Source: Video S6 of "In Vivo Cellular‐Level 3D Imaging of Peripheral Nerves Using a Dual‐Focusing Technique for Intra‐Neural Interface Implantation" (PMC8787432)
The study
The authors build an optical coherence tomography (OCT) platform with an extended depth of focus to image the microstructure of peripheral nerves in living animals, mainly rat sciatic nerve, with a rabbit as a test of use in larger animals.

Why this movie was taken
It is the real-time view from the rabbit test. The left sciatic nerve of one anaesthetised New Zealand White rabbit was surgically exposed and imaged through a 2.7 mm wide GRIN-lens probe. There is no stain or fluorescent marker: the pseudo-colour shows back-scattered light, brighter meaning stronger signal. After a title card, a single panel shows an OCT cross-section; depth runs downward. Printed labels mark adipose tissue, blood vessels and MA (myelinated axons). Stated scan settings for the rabbit: 50 kHz A-line rate, 50 Hz transverse scanning. No clock is visible in the frames supplied, and the playback speed is not stated. Scale bar 100 µm. The paper does not state explicitly whether the outer adipose tissue had been peeled for this recording.

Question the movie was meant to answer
Which structures of the living rabbit nerve can be made out in live cross-section, and does their appearance change over time?

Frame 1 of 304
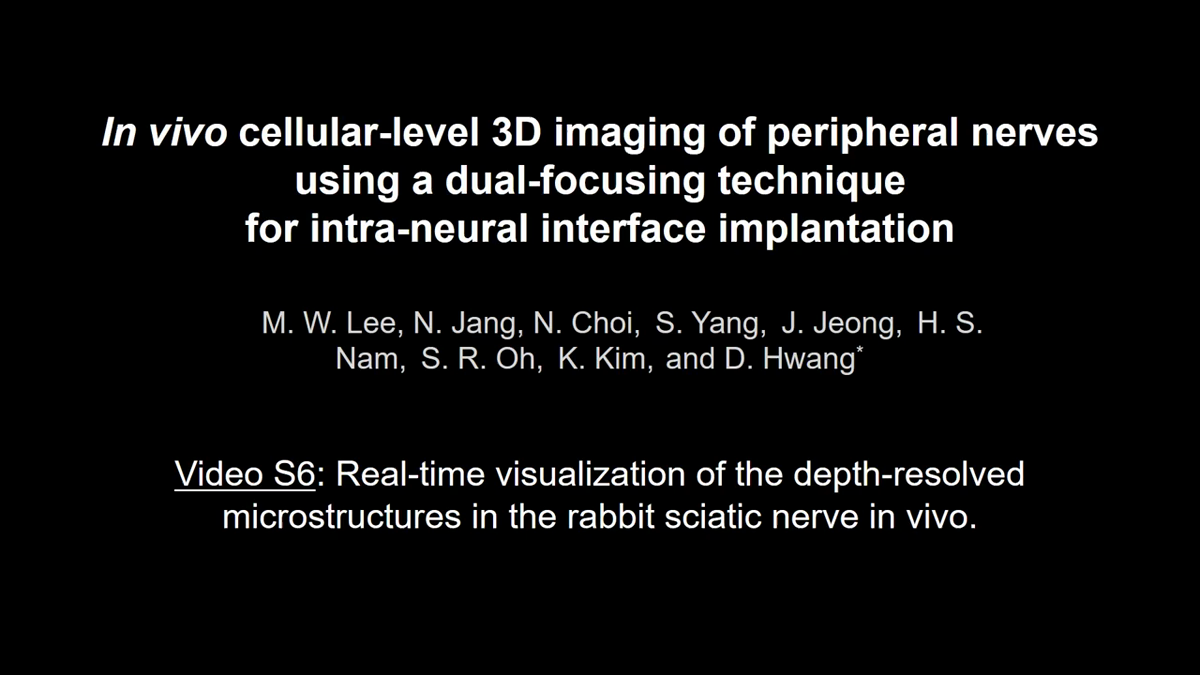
The rabbit sciatic nerve is a living cable that carries motor commands to the hindlimb and sensory signals back. Its myelinated axons are wrapped by Schwann cells in compact, lipid-rich membrane, which insulates the internodes so that action potentials jump between nodes of Ranvier. Endoneurial collagen and capillaries surround the axons, the perineurium bundles them into fascicles and maintains a diffusion barrier, and the outer epineurium holds collagen, fat and the larger vessels that feed the nerve.

With no stain, contrast should come from refractive-index steps. Lipid-rich myelin against watery axoplasm and endoneurium should scatter strongly, adipocytes should show bright borders around weakly scattering lipid droplets, and flowing red cells should make vessel signal fluctuate and often shadow the tissue below. The recording asks whether these parts can be told apart in an anaesthetised animal, and whether they change. Blood flow, pulse and breathing could alter the view within seconds, whereas axons and fat should keep their structure; conduction itself is not reported by this contrast.

This frame is only the title card, announcing depth-resolved microstructure in vivo, so it shows no tissue and the nerve's perfusion, myelin and surgical condition cannot yet be judged.

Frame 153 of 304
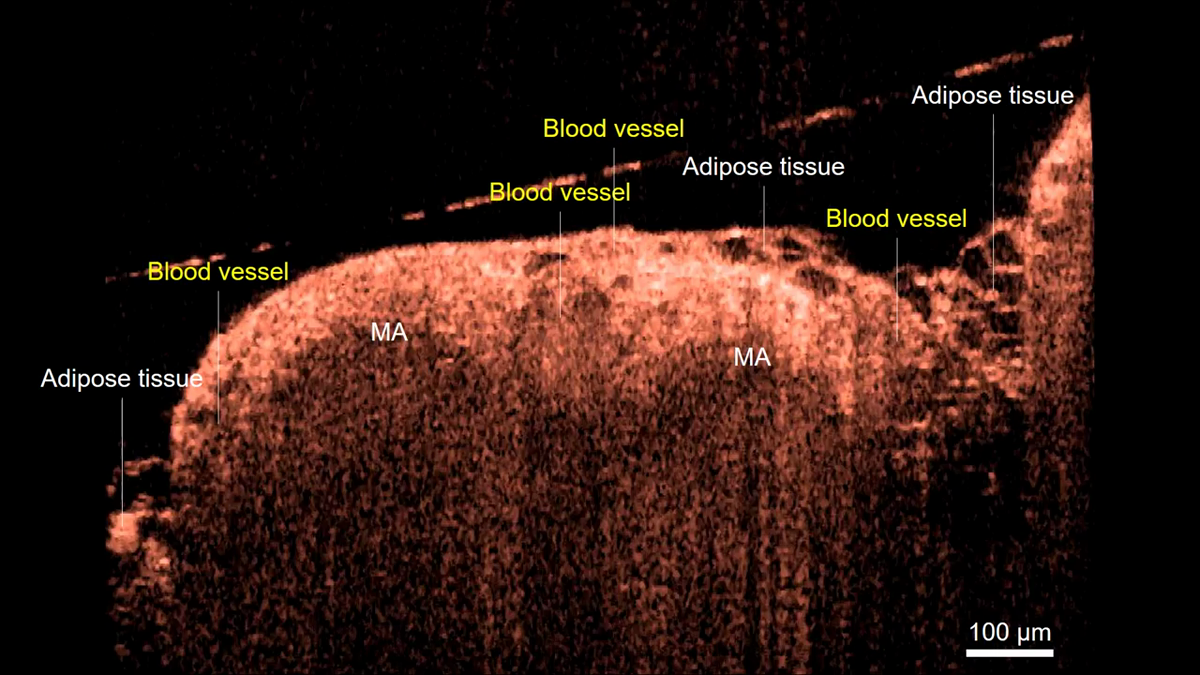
The exposed nerve still carries its supporting tissues. Fat remains at both flanks and in a thin patch on the upper surface, where adipocytes form a honeycomb of bright borders around dark spaces a few tens of micrometres wide. This fits index steps at the cell edges around uniform lipid droplets, which scatter little, and shows that any peeling of fat was incomplete here.

Four labelled vessels lie near the surface or at the flanks. One central label ends in a mottled, darker region that could be a blood-filled lumen; the smaller, flattened dark profile just above it is not where the label ends. One frame cannot show whether blood is flowing.

The two MA labels sit at the lower edge of a bright superficial layer roughly 100 µm deep. In the authors' companion volume of a rabbit sciatic nerve, the line for myelinated axons ends inside such a bright layer and the line for epineurium ends at its surface. The layer therefore probably includes superficial myelinated fibres as well as a collagen-rich sheath. That volume also marks the neighbouring fascicle as a separate body, so the two MA regions may belong to one fascicle. Single axons are not resolved, and the deeper dimming most likely reflects light lost in overlying tissue, not missing axons.

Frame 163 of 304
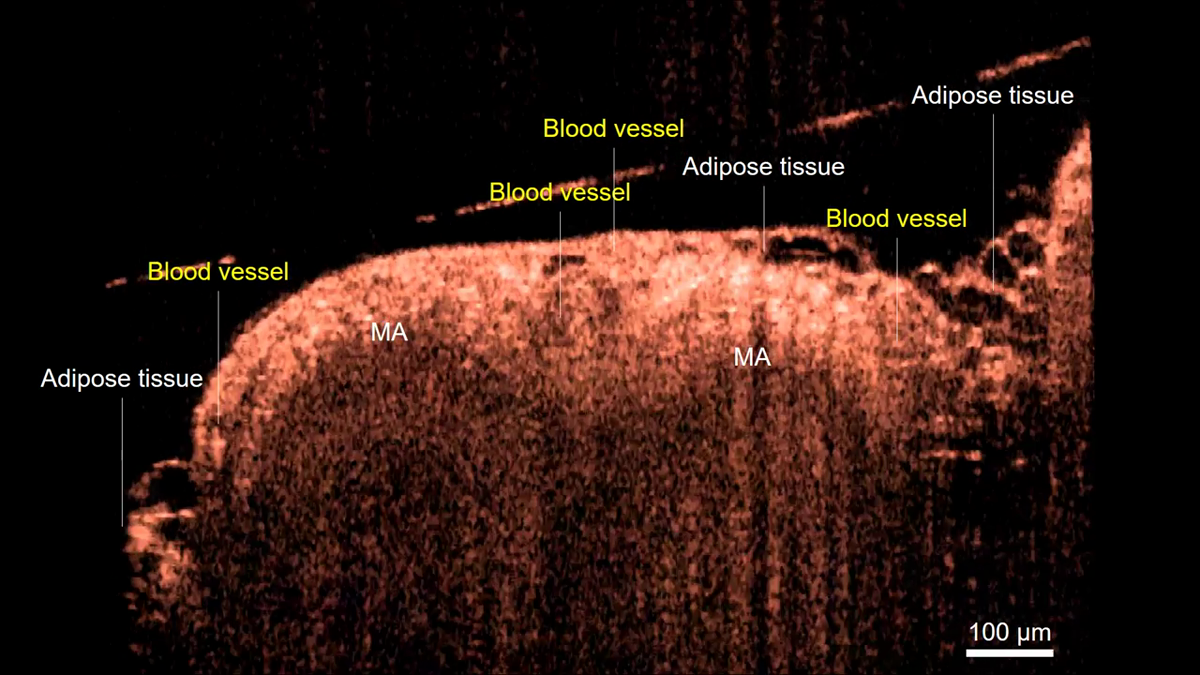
The nerve has slid sideways by about 25 µm as a body, and probably also along its length, so this cross-section cuts slightly different tissue. In the first frame or two the small fat cells on the upper surface give way to a flat, dark space about 100 µm long, perhaps adjoining adipocytes cut lengthwise. A rounded adipocyte profile appears at one flank, where the nerve edge shifts inward, and fat at the other flank is rearranged. Adipocytes cannot remodel that fast. The surface also rises by about 5 µm, sinks by about 10 µm and starts to rise again at the end. Breathing, pulse, muscle movement or probe drift could cause this, and about one such swing is too little to show a rhythm.

The mottled region below the central label persists, and its grain changes from frame to frame. Blood cells moving through a lumen would do this, but the section is shifting too, so the evidence is weak here. A small, flattened dark profile persists above it. Both MA regions keep their bright cover and dimmer interior, with no sign of axonal change.

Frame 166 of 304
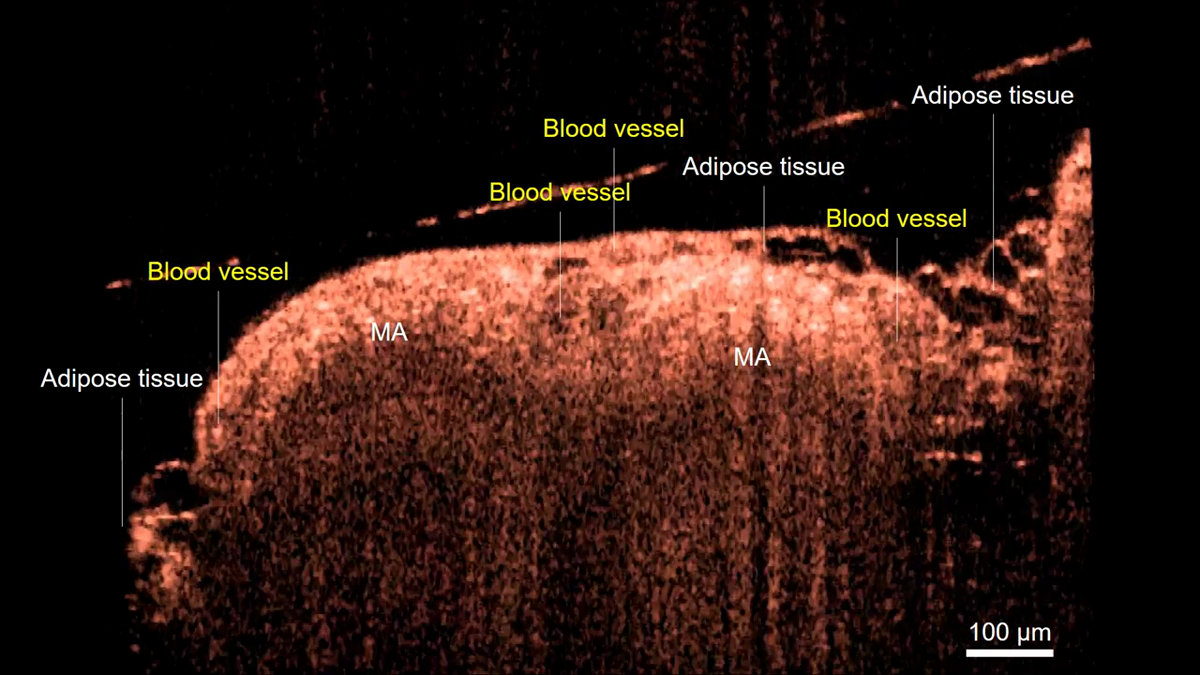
The nerve stays nearly still over these three frames, which supports the idea that the earlier rearrangement came from a brief slip of tissue or probe rather than remodelling. The adipocytes at both flanks keep their outlines. The flat dark space in the upper fat also persists, crossed by a thin bright line that is probably the shared border of neighbouring fat cells.

Blood is probably moving in the region under the central label. Its fine grain is replaced from one frame to the next, while the grain of the surrounding MA tissue largely repeats once the small bulk motion is allowed for. Turnover of moving red cells is what produces such a loss of match in OCT angiography [PMC6042878]. The labelled region at the fat-bearing flank behaves the same way. Three frames are few, and neither speed nor direction can be read. The flattened dark profile above the central region holds its place and size, and shows no visible dilation or collapse.

Neither MA region changes. The dark column through one of them stays beneath the edge of the fat space, so it is more likely a shadow than a gap between axons.

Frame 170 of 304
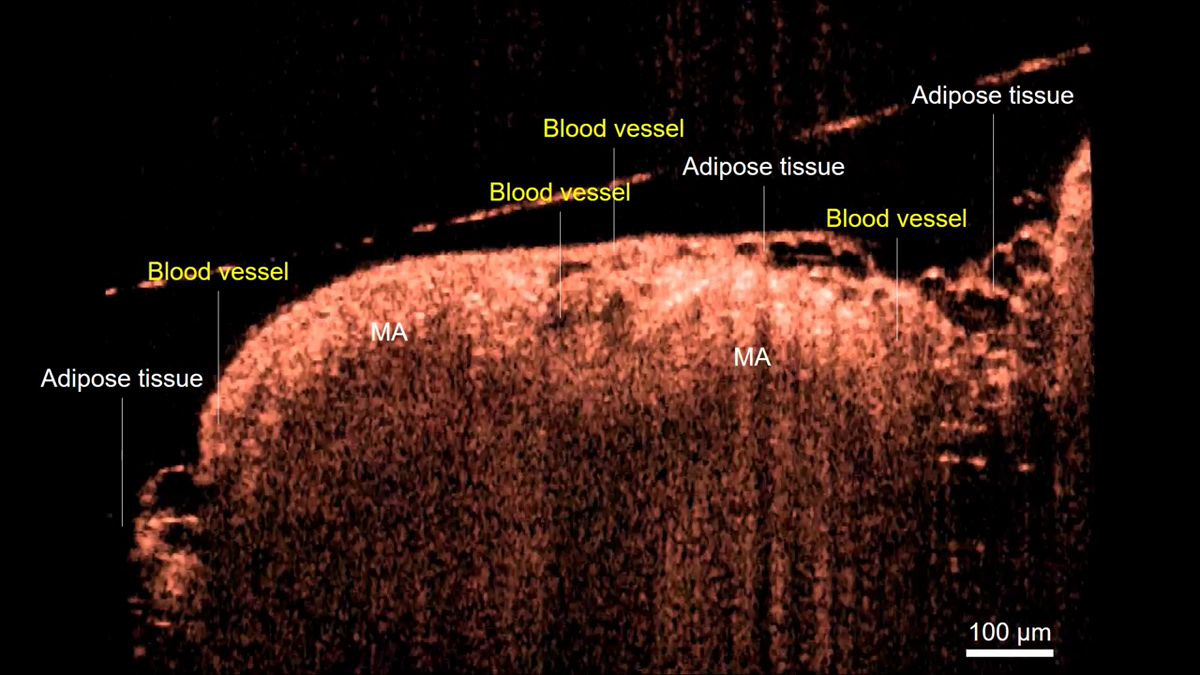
The nerve is drifting slowly again, probably as a whole. Over these four frames its surface sinks by roughly 5 µm away from the probe, and the thin reflecting boundary above it descends by a similar amount. Swelling or compression would change the gap between them, so this looks like bulk displacement of the tissue or probe, perhaps from breathing or handling, though the interval is too short to show a rhythm.

The fat suggests a little sliding along the nerve as well. At one flank a second dark space becomes clearer beneath the rounded adipocyte, at the other the cell profiles are slightly reshaped, and a small space shows beside the flat one on top. The section is probably passing through neighbouring adipocytes.

The labelled vessels still look perfused: the grain under the central label and at the fat-bearing flank is replaced every frame, while the MA tissue beside them keeps its grain. The flattened dark profile above the central vessel becomes fainter while the vessel below remains, so a change of section explains this better than constriction. Neither MA region shows any structural change.

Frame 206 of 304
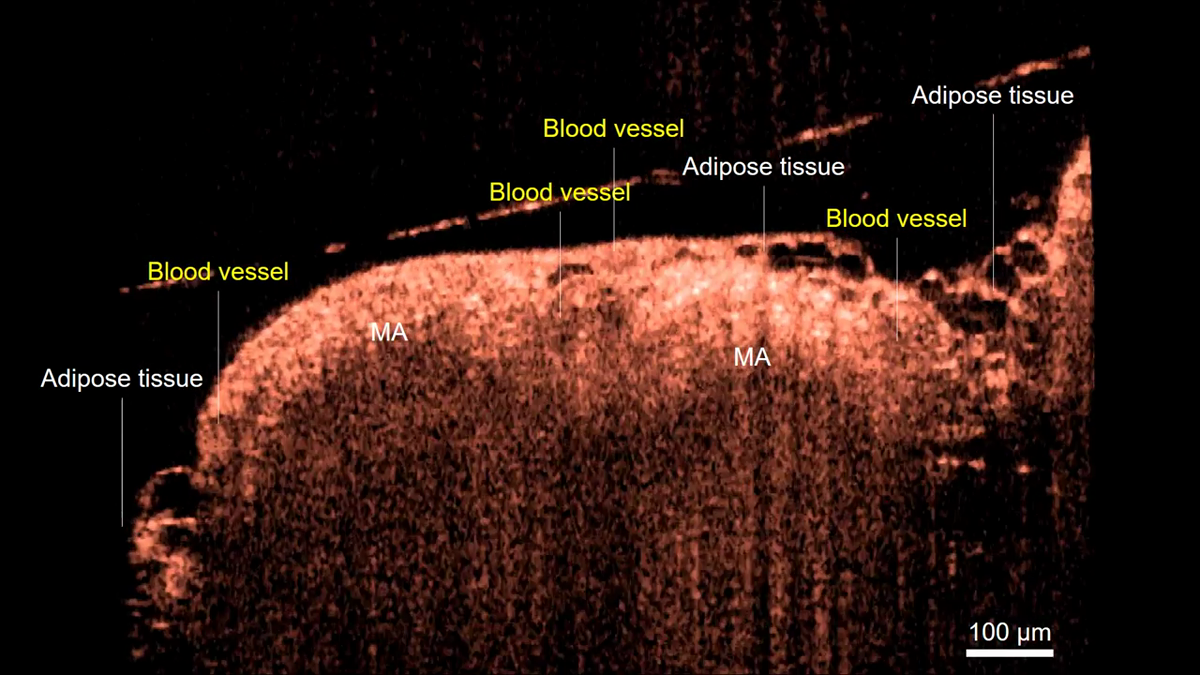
The nerve is moving rhythmically while its structure stays the same. Its surface sinks slowly and rebounds within two or three frames, close to every 10 frames, by roughly 8 µm each time, and it slides sideways a few micrometres in step. The thin boundary above follows it, so this is bulk motion of tissue or probe. Transmitted breathing or pulse could drive it, but without a clock the rate is unknown. Between the first and last frames the surface differs by only about 2 µm, because they fall at similar points in the cycle. Adipocytes at both flanks and in the upper patch return to the same profiles, so the section keeps cutting nearly the same fat.

Blood is almost certainly moving in the labelled vessels. The region under the central label is rounded and about 100 µm wide. Its two sides are darker than its middle, as expected where red cells align with the vessel wall and return less light from the sides [PMC6042878]. Its grain is replaced at every frame, while equally bright nerve tissue keeps its grain. The labelled regions at both flanks and the small one beside the central vessel also lose their grain. The flattened dark profile above keeps its edges between cycles, which fits a fat cell or a fluid-filled cleft better than a lumen.

Both MA regions keep their depth pattern, with no visible swelling or loss of structure.

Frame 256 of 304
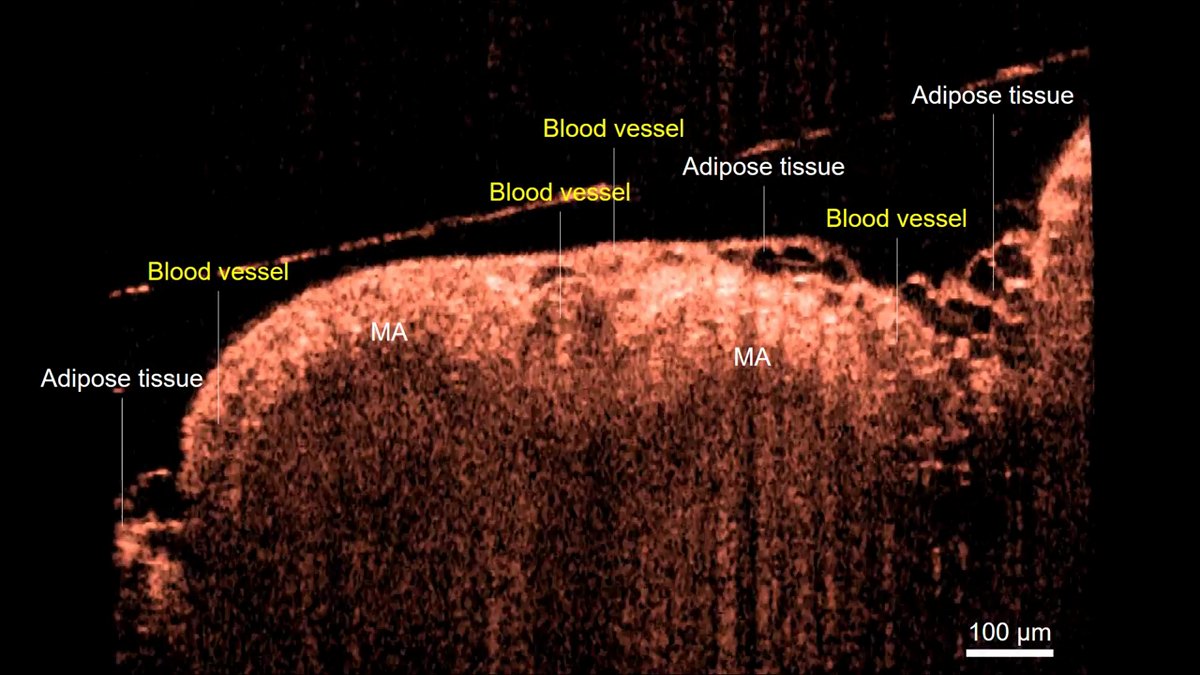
The nerve has moved sideways as a unit, by roughly 20 µm, with no sign of swelling. One flank moves outward while the fat and neighbouring tissue at the other flank move inward by a similar amount; swelling would push both flanks apart. Before this the rhythm carries on through several more cycles of slow sinking and quick rebound, at the same spacing of about 10 frames. Most of the sideways shift comes with the rebound late in the interval and has not reversed. The regular motion and the slip may therefore be linked, for example if a breath or muscle twitch makes the nerve or probe give way.

The fat also suggests a small change in section along the nerve: at the inward-moving flank, one broad dark space becomes flatter and divided, and an adipocyte profile beside the rounded cell grows clearer. The upper fat patch keeps its pattern and travels with the nerve.

The central vessel travels with the nerve too and stays perfused by the same test: its grain is replaced at every frame while MA tissue beside it keeps its own. Its sides stay about one third dimmer than the neighbouring nerve, so it shows no lasting dilation or collapse. Both MA regions keep their depth pattern.

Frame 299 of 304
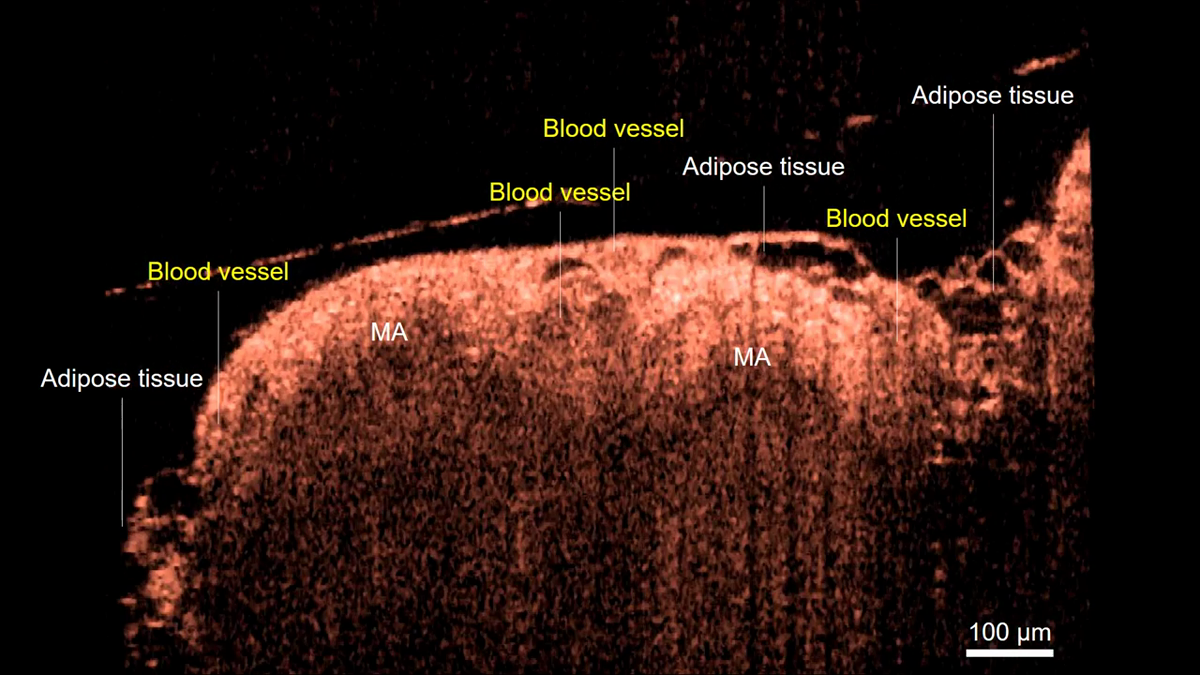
The nerve first slips further the same way and then comes back. The flank moves outward by about another 20 µm in steps that accompany two rebounds of the rhythm. Within about five frames it then returns by some 35 µm, which leaves it roughly 15 µm further in than at the start of the interval. The displacement was therefore mostly reversible. During the second slip and the start of the return the surface also rises by about 15 µm. Slow sinking and quick rebound continue at the same spacing to the end, so the cycle survives the slip; breathing, pulse or muscle tension could drive both.

The section along the nerve has not returned exactly. The divided fat space on top becomes one long space within a frame of the return starting, and the fat at the opposite flank shows new profiles, probably newly cut adipocytes.

The flattened profile is now a dark arch over the central vessel. Tissue around it keeps its grain while the grain in the vessel beneath is replaced every frame. The arch is therefore more likely fat or a fluid-filled cleft against the vessel wall than part of the lumen. The four labelled vessels still look perfused, and neither MA region shows swelling or structural loss.

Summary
In the living sciatic nerve, myelinated axons carry signals while perineurium and epineurium protect them, feeder vessels supply them and fat cushions them. After the title card, tissue is visible from frame 153. Adipocytes form bright-edged, dark spaces at both flanks and on the upper surface. The MA labels sit at the lower edge of a bright superficial layer that probably includes myelinated fibres as well as sheath; the dimming with depth most likely reflects light loss.

The four labelled vessels behave as perfused. Their fine grain is replaced at every frame while the grain of nerve tissue of the same brightness persists, even 20 frames apart. The largest, under a central label, is rounded and about 100 µm wide.

The nerve mainly moved as a body. From about frame 161 to 297 the surface sinks slowly and rebounds quickly every 9 or 10 frames, by about 8 µm, on top of a slow net sinking of about 8 µm up to frame 246. The sinking at frames 166–170 is one phase of this cycle. A sideways slip begins at frame 249, grows in steps to about 35 µm by frame 270 and reverses between 272 and 277. The section also changed along the nerve, near frame 153 and again at 273, altering the fat profiles. I saw no swelling or axonal remodelling.

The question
Largely answered. Adipose tissue is clear throughout, from its dark, bright-edged spaces. The labelled vessels can be told from nerve by their lost grain (clearest in frames 170–249 and 282–298), although below each lumen the effect continues as a tail or shadow, so its floor is uncertain. Speed and direction of flow are not reported. The MA regions can be located, but single axons and myelin sheaths are not resolved. Appearance does change: blood grain turns over each frame, the whole nerve moves rhythmically, and the fat profiles alter when the section changes. Tissue structure itself shows no convincing change, and nerve function is not reported.

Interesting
First, the rhythmic displacement could be transmitted breathing or pulse. I am confident of the repeat, about 9.7 frames, but not its cause: this means about 62 cycles per minute if playback is real time at 10 frames per second, or 185 at 30. Heart rates near 200 per minute are reported in rabbits under ketamine and propofol [PMC11161920], so pulse is possible at the faster rate; a probe or processing artefact is not excluded. Timed recording with ECG and ventilation traces, with a brief breath hold, would separate these.

Second, the central vessel has darker sides than middle. This fits red cells aligned along the wall, which return more light from the top and bottom of a lumen than from its sides [PMC6042878]. The flattened profile above it, a dark arch by frame 299, does not share the vessel's grain turnover and is probably fat or a fluid-filled cleft. Confidence is moderate for the vessel and low for the arch. OCT angiography, brief occlusion and matched histology would test both.

Third, the sideways slip advances with the rebounds of the rhythm, at about frames 249, 259 and 269. A regular push may move the nerve against its loose bed or the probe until it gives. Confidence is low, with only three steps. Volumetric tracking of fat and nerve during controlled ventilation and gentle limb movement would test it.

